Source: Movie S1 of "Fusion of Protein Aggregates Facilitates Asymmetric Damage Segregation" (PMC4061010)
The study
The authors film protein aggregates in living fission yeast (Schizosaccharomyces pombe), a rod-shaped yeast that divides symmetrically, and combine the imaging with a mathematical model to study how aggregates behave during the cell cycle and are shared between daughter cells at division, with and without stress.

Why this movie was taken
It is part of the basic description of aggregates during the cell cycle. Strain MC19 expresses Hsp104-GFP; the caption mentions no stress or drug, so the cells are presumably unstressed (full genotype not given here). Hsp104 is a disaggregase that binds aggregated proteins; its bright puncta are used to mark aggregates. The paper also describes diffuse Hsp104-GFP in the nucleus and cytoplasm. Left: bright field. Right: Hsp104-GFP in inverted contrast (signal is black), maximum projection of a 10-image z-stack. One frame per minute, clock in minutes, 0 to 60 min. Scale bar 2 µm.

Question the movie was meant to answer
How do the number, position and size of the Hsp104-GFP puncta change over time within a cell?

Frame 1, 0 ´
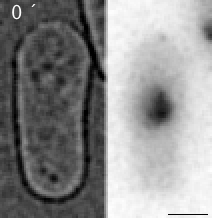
This is a single fission yeast cell, a walled rod that grows at its tips, keeps its nucleus near the middle and normally divides there with a septum. Its proteins sometimes misfold and clump. Hsp104, a hexameric ATP-driven disaggregase, binds such clumps and, in work on yeasts, pulls polypeptides out of them so that they can refold, usually together with Hsp70 and Hsp40 chaperones. A bright Hsp104-GFP punctum therefore reports chaperone-bound aggregate, while the diffuse signal is presumably mostly unengaged Hsp104. Over an hour the movie can test whether aggregates appear, move, fuse, grow or dissolve; a maximum projection gives position only in the plane of view.

The cell is now probably in interphase: it is about 9 µm long, shorter than the roughly 14 µm at which wild-type cells usually divide, and no septum is visible. Hsp104 is spread faintly through the cytoplasm and concentrated in a broad central zone, probably the nucleus. Within or over that zone lies a dense focus with a narrower extension toward one end, which could be one irregular aggregate or several unresolved ones; the projection cannot say whether it is inside the nucleus or beside it. A much fainter speck near that same end may be a small aggregate, but one frame cannot establish this.

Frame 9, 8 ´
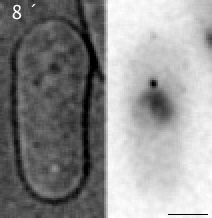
The cell now carries a distinct Hsp104-bound aggregate: a compact punctum, about 0.4 µm across and so near the resolution limit, sits against the tip-facing edge of the central Hsp104 zone. It is not distinguishable at 5 min, is present at 7 min and is denser at 8 min. Misfolded proteins may have nucleated a new clump that is recruiting more Hsp104. Alternatively, an existing aggregate may have left the central mass or moved into better focus; the bright-field focus also wavers, so the darkening alone does not prove growth. Its position suggests cytoplasm beside the nucleus, but the projection cannot confirm this.

The central Hsp104 has meanwhile lost its dense core and become a broad, uneven patch. My earlier reading of that core as aggregate is therefore weakened: it may be mostly soluble nuclear Hsp104, kept out of part of the nucleus, or an aggregate that dispersed or lost focus. No septum has formed.

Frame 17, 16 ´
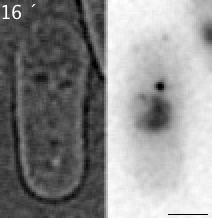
The cell keeps its main aggregate intact: the dense Hsp104 punctum persists for all eight minutes with no clear growth, splitting or dissolution, so it is not a momentary Hsp104 cluster. It closely follows the central Hsp104 zone, both shifting about 0.6 µm toward mid-cell by 11 min and back by 15 min, while the speck near the tip does not follow. This suggests that the aggregate is held near the nucleus, by attachment or crowding. In fission yeast, polymerizing microtubules push on the nucleus and make it oscillate along the cell (PMC8015250), which could explain both movements.

A fainter punctum, distinguishable at 12 min, is probably the one lying about 0.8 µm closer to the nuclear zone at 13 min. It then lingers there, still about 1 µm from the large aggregate at 16 min, so no fusion has occurred. Another faint speck recurs along the cell side near the same tip from 11 min, perhaps a small aggregate that stays put.

The central Hsp104 forms a crescent whose orientation changes, beside a paler region. This supports soluble Hsp104 distributed unevenly in a turning nucleus, although no nuclear marker confirms it.

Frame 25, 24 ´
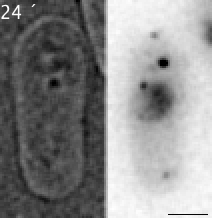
The cell now carries a second clear aggregate: the faint clump beside the nuclear zone gains Hsp104 signal between 17 and 19 min and, despite dimming at 20 min, persists to 24 min. It has probably accumulated misfolded protein or bound more Hsp104, though a shift in focus could contribute. It comes within about 0.7 µm of the large aggregate at 21 min, but by 24 min they are about 1.5 µm apart, so proximity has not led to fusion here.

The large aggregate moves independently of the probable nucleus. At 21 min the nuclear zone lies farther away, then returns about 1 µm by 24 min, while the large aggregate shifts about 0.6 µm tipward in the last minute. This weakens my earlier idea that it is held at the nucleus; loosely confined cytoplasmic diffusion or stirring fits better.

Faint specks also come and go in the opposite half, with one distinct at 24 min, suggesting small aggregates there too. No septum is visible.

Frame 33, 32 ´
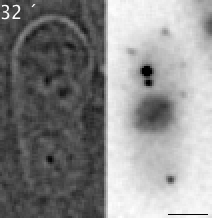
The cell has brought its two main aggregates together without yet fusing them. They close from about 1.5 to 0.8 µm apart between 24 and 25 min, then stay roughly 0.6 to 0.8 µm apart while the smaller one swings from the large one's flank to its nucleus-facing side. They may share a confined pocket of cytoplasm between nucleus and tip, or be loosely tethered; at 32 min they are still two resolved puncta, and depth could add to their separation.

The smaller aggregate becomes clearly denser in Hsp104 between 29 and 30 min and stays so to 32 min. The large one broadens from about 0.5 to 0.6 µm before any fusion, and the one in the opposite half, no longer a transient speck, persists and strengthens unevenly. All three have probably gathered misfolded protein or Hsp104, although a steady change in focus could contribute. Among faint specks along the cell sides, one recurring from 28 min lies where a faint speck was seen at 11-16 min, so it may be a long-lived small aggregate; others may be newly forming.

The central Hsp104 is now a rounded zone about 2 µm across, further supporting soluble nuclear Hsp104. No septum is visible.

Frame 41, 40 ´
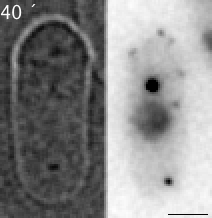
The cell has probably fused its two main aggregates, lowering their number while enlarging one. They touch in projection at 33 min but lie about 1.2 µm apart at 35 min, which argues against the tight tether I suggested. By 36 min only one punctum remains in that region. It is slightly elongated at 37 min, round by 39 min, and stays single through 40 min. Overlap in depth is possible, but five minutes without separating favours fusion, likely by chance collision and sticking. Rapid dissolution of the smaller clump fits less well, because the survivor is slightly broader than the large aggregate was; saturated signal prevents checking whether Hsp104 is conserved.

The merged aggregate then drifts about 1 µm toward a nearly stationary nuclear zone over four minutes, so it remains mobile. The opposite-half aggregate barely moves and persists separately, perhaps because the nucleus and distance limit encounters. Faint specks recur near the tip and cell sides, suggesting that small aggregates still form. No septum is visible.

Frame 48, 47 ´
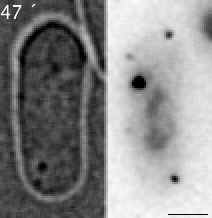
The cell has probably entered anaphase of its largely closed mitosis, in which fission yeast keeps most of its nuclear envelope, apart from local openings (PMC11148042), while the spindle stretches the nucleus. The nuclear Hsp104 zone stays rounded, about 2 µm across, until 45 min, is clearly elongated at 46 min and reaches about 3.3 µm or slightly more by 47 min, with a denser patch toward each end. That speed suits spindle elongation, and the shape change strengthens the case for soluble nuclear Hsp104. Microtubules merely deforming an interphase nucleus remain possible: the cell is only about 9 µm long, short for mitosis, and shows neither two separate nuclei nor a septum.

The large aggregate stays single, supporting fusion, and drifts about 0.7 µm toward the cell side without stretching with the nucleus, so it is probably cytoplasmic. The tip aggregate, until now the faint speck followed near that end, darkens markedly from 42 min, probably gaining misfolded protein or Hsp104. The opposite-half aggregate persists with little movement. A mid-cell division would therefore place it in a different daughter from the large and tip aggregates.

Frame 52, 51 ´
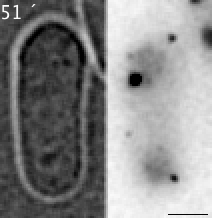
The cell is separating two daughter nuclei, which confirms anaphase and makes the alternative of a deformed interphase nucleus unlikely. The nuclear Hsp104 zone resolves into two lobes by 48 to 49 min. Their centres move from about 2 µm apart at 47 min to 5.4 µm at 51 min, a steady 0.8 µm/min or so, as expected if an elongating anaphase B spindle is pushing the nuclei apart. The cell's short length was therefore a poor guide to its cycle stage.

The aggregates do not ride with the nuclei. The large one shifts only about 0.25 µm while a daughter nucleus passes it toward the tip, and the opposite-half aggregate hardly moves as the other nucleus arrives beside it. Neither is evidently pulled by the spindle, so aggregate inheritance here probably depends on where each already sits. A faint aggregate along the cell side becomes clearer by 50 min, in the half with fewer aggregates. No septum is visible yet.

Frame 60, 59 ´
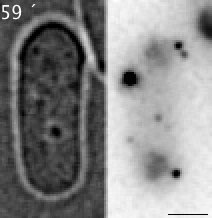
The cell has probably finished anaphase B and dismantled its spindle. The daughter nuclei, seen by their diffuse Hsp104, reach about 6.8 µm apart near 54 min, then move back to about 5.7 µm by 59 min. In fission yeast, nuclei commonly move inward once the spindle no longer holds them near the tips. The opposite-half nucleus also darkens from about 56 min, as if it were regaining Hsp104. No septum is visible.

Aggregates are nudged but not carried along. As the nucleus reaches the tip, the large aggregate shifts about 0.4 µm tipward in one minute, while the tip aggregate moves about 0.6 µm the other way, against the nucleus, and darkens abruptly at 52 min. Both then nearly hold position while the nuclei return, and the opposite-half one shifts only about 0.3 µm. This argues against pulling by the spindle and suggests crowding by the arriving nucleus.

The cell-side speck seen recurrently beside the large aggregate touches it at 52 min, forms a small bump on it at 53-54 min and is absorbed into a round, slightly broader outline by 56 min, probably a second fusion. A small aggregate becomes distinct about 0.5 µm from the tip one by 56 min, still unfused at 59 min. Another drifts about 1.5 µm from near the large one, pauses around mid-cell at 55-58 min and lies slightly beyond it at 59 min, so its inheritance is unsettled until a septum forms.

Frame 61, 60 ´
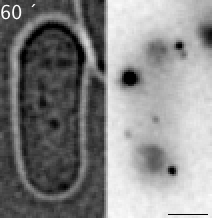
The cell ends the hour in late mitosis, its daughter nuclei probably still relaxing inward after spindle disassembly: their separation falls from about 5.7 to 5.4 µm, almost entirely because the opposite-half nucleus moves. The strong aggregate beside that nucleus and the small one along the cell side each shift about 0.3 µm the same way, while the large and tip aggregates stay put. One shared step may reflect local cytoplasm displaced with the nucleus and need not mean attachment.

The small aggregate near the tip remains beside its neighbour, dimmer but unfused. The one that crossed mid-cell now lies about 0.6 µm beyond it, so a central septum would leave roughly three visible aggregates on each side, but the large, probably fused one in only one daughter. No septum is visible, so inheritance is not yet fixed.

Over the hour, this cell's aggregates appear small, wander, grow unevenly and sometimes fuse, and no persistent one clearly dissolves.

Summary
Hsp104 binds misfolded-protein clumps, so its bright puncta report aggregates, while the diffuse central signal probably reports soluble nuclear Hsp104. The cell began with only a faint tip speck and an ambiguous central focus. A distinct aggregate appeared by 7-8 min, and a second strengthened from 17 min. The two wandered, came close and separated more than once, then probably fused at about 36 min. A separate aggregate strengthened in the opposite half, the tip speck darkened from 42 min, and faint ones kept appearing near the tip and cell sides. One long-lived cell-side speck probably fused with the large aggregate at 52-56 min.

The nuclear zone elongated from about 46 min and split into two lobes by 48-49 min. The nuclei moved apart at roughly 0.8 µm/min, reached about 6.8 µm apart near 54 min, and then relaxed inward, probably after spindle disassembly. The larger aggregates shifted by at most about 0.6 µm as the nuclei passed and were not carried with them. This fits aggregates that move by confined diffusion and sometimes stick on collision, with inheritance set largely by location. The movie ends before a septum forms.

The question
The movie answers partly, for one cell. Number rises overall, from at most a few puncta early to about six or seven at 40 min and six at 60 min; the probable fusions at 33-40 and 52-56 min lower it. Position changes by irregular wandering: approaches at 21 and 25 min did not produce fusion, and a small aggregate crossed mid-cell by 59 min. The large aggregate broadens from about 0.45 µm (16 min) to 0.6 µm (31 min, before fusion), 0.75 µm (40 min) and 0.85 µm (60 min), probably through both accumulation and fusion; no persistent aggregate clearly dissolves. The bright-field focus drifts one way through the hour, so part of the rise in visible specks could be focal. Saturation and projection prevent measuring mass or proving fusion, and inheritance is not shown.

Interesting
First, when a daughter nucleus reaches the tip (51-53 min), the large aggregate shifts slightly tipward while the tip aggregate moves the opposite way, against the nucleus. Aggregates therefore may be displaced by crowding, with no anchorage to nucleus or spindle. I am fairly confident for this cell; tracking aggregates in three dimensions with nuclear-envelope and spindle-pole markers would test it.

Second, diffuse nuclear Hsp104 fades as the nucleus divides and then partly recovers in the opposite-half daughter by 60 min. Another cell of this strain (Movie S2) shows the same dip and recovery. Recovery argues against bleaching or lasting titration by aggregates alone. Leakage followed by re-import is possible, since the fission yeast envelope opens locally late in anaphase (PMC11148042), but thinner, smaller nuclei or focus could also lower the signal. Confidence in the dip is good, in its cause low; an inert nuclear-localized marker filmed alongside Hsp104 would separate these.

Third, the cell enters mitosis at only about 9 µm, well below the usual 14 µm. The Movie S2 cell, of the same strain, appears similarly short if its scale is the same, so this is probably not peculiar to one cell or its aggregate load. Growth conditions or strain background may be responsible: starved wild-type cells divide at about 10.9 µm (PMC6391065). The scale may also be inaccurate; measuring division length in MC19 and untagged parents, with calibrated imaging, would tell.

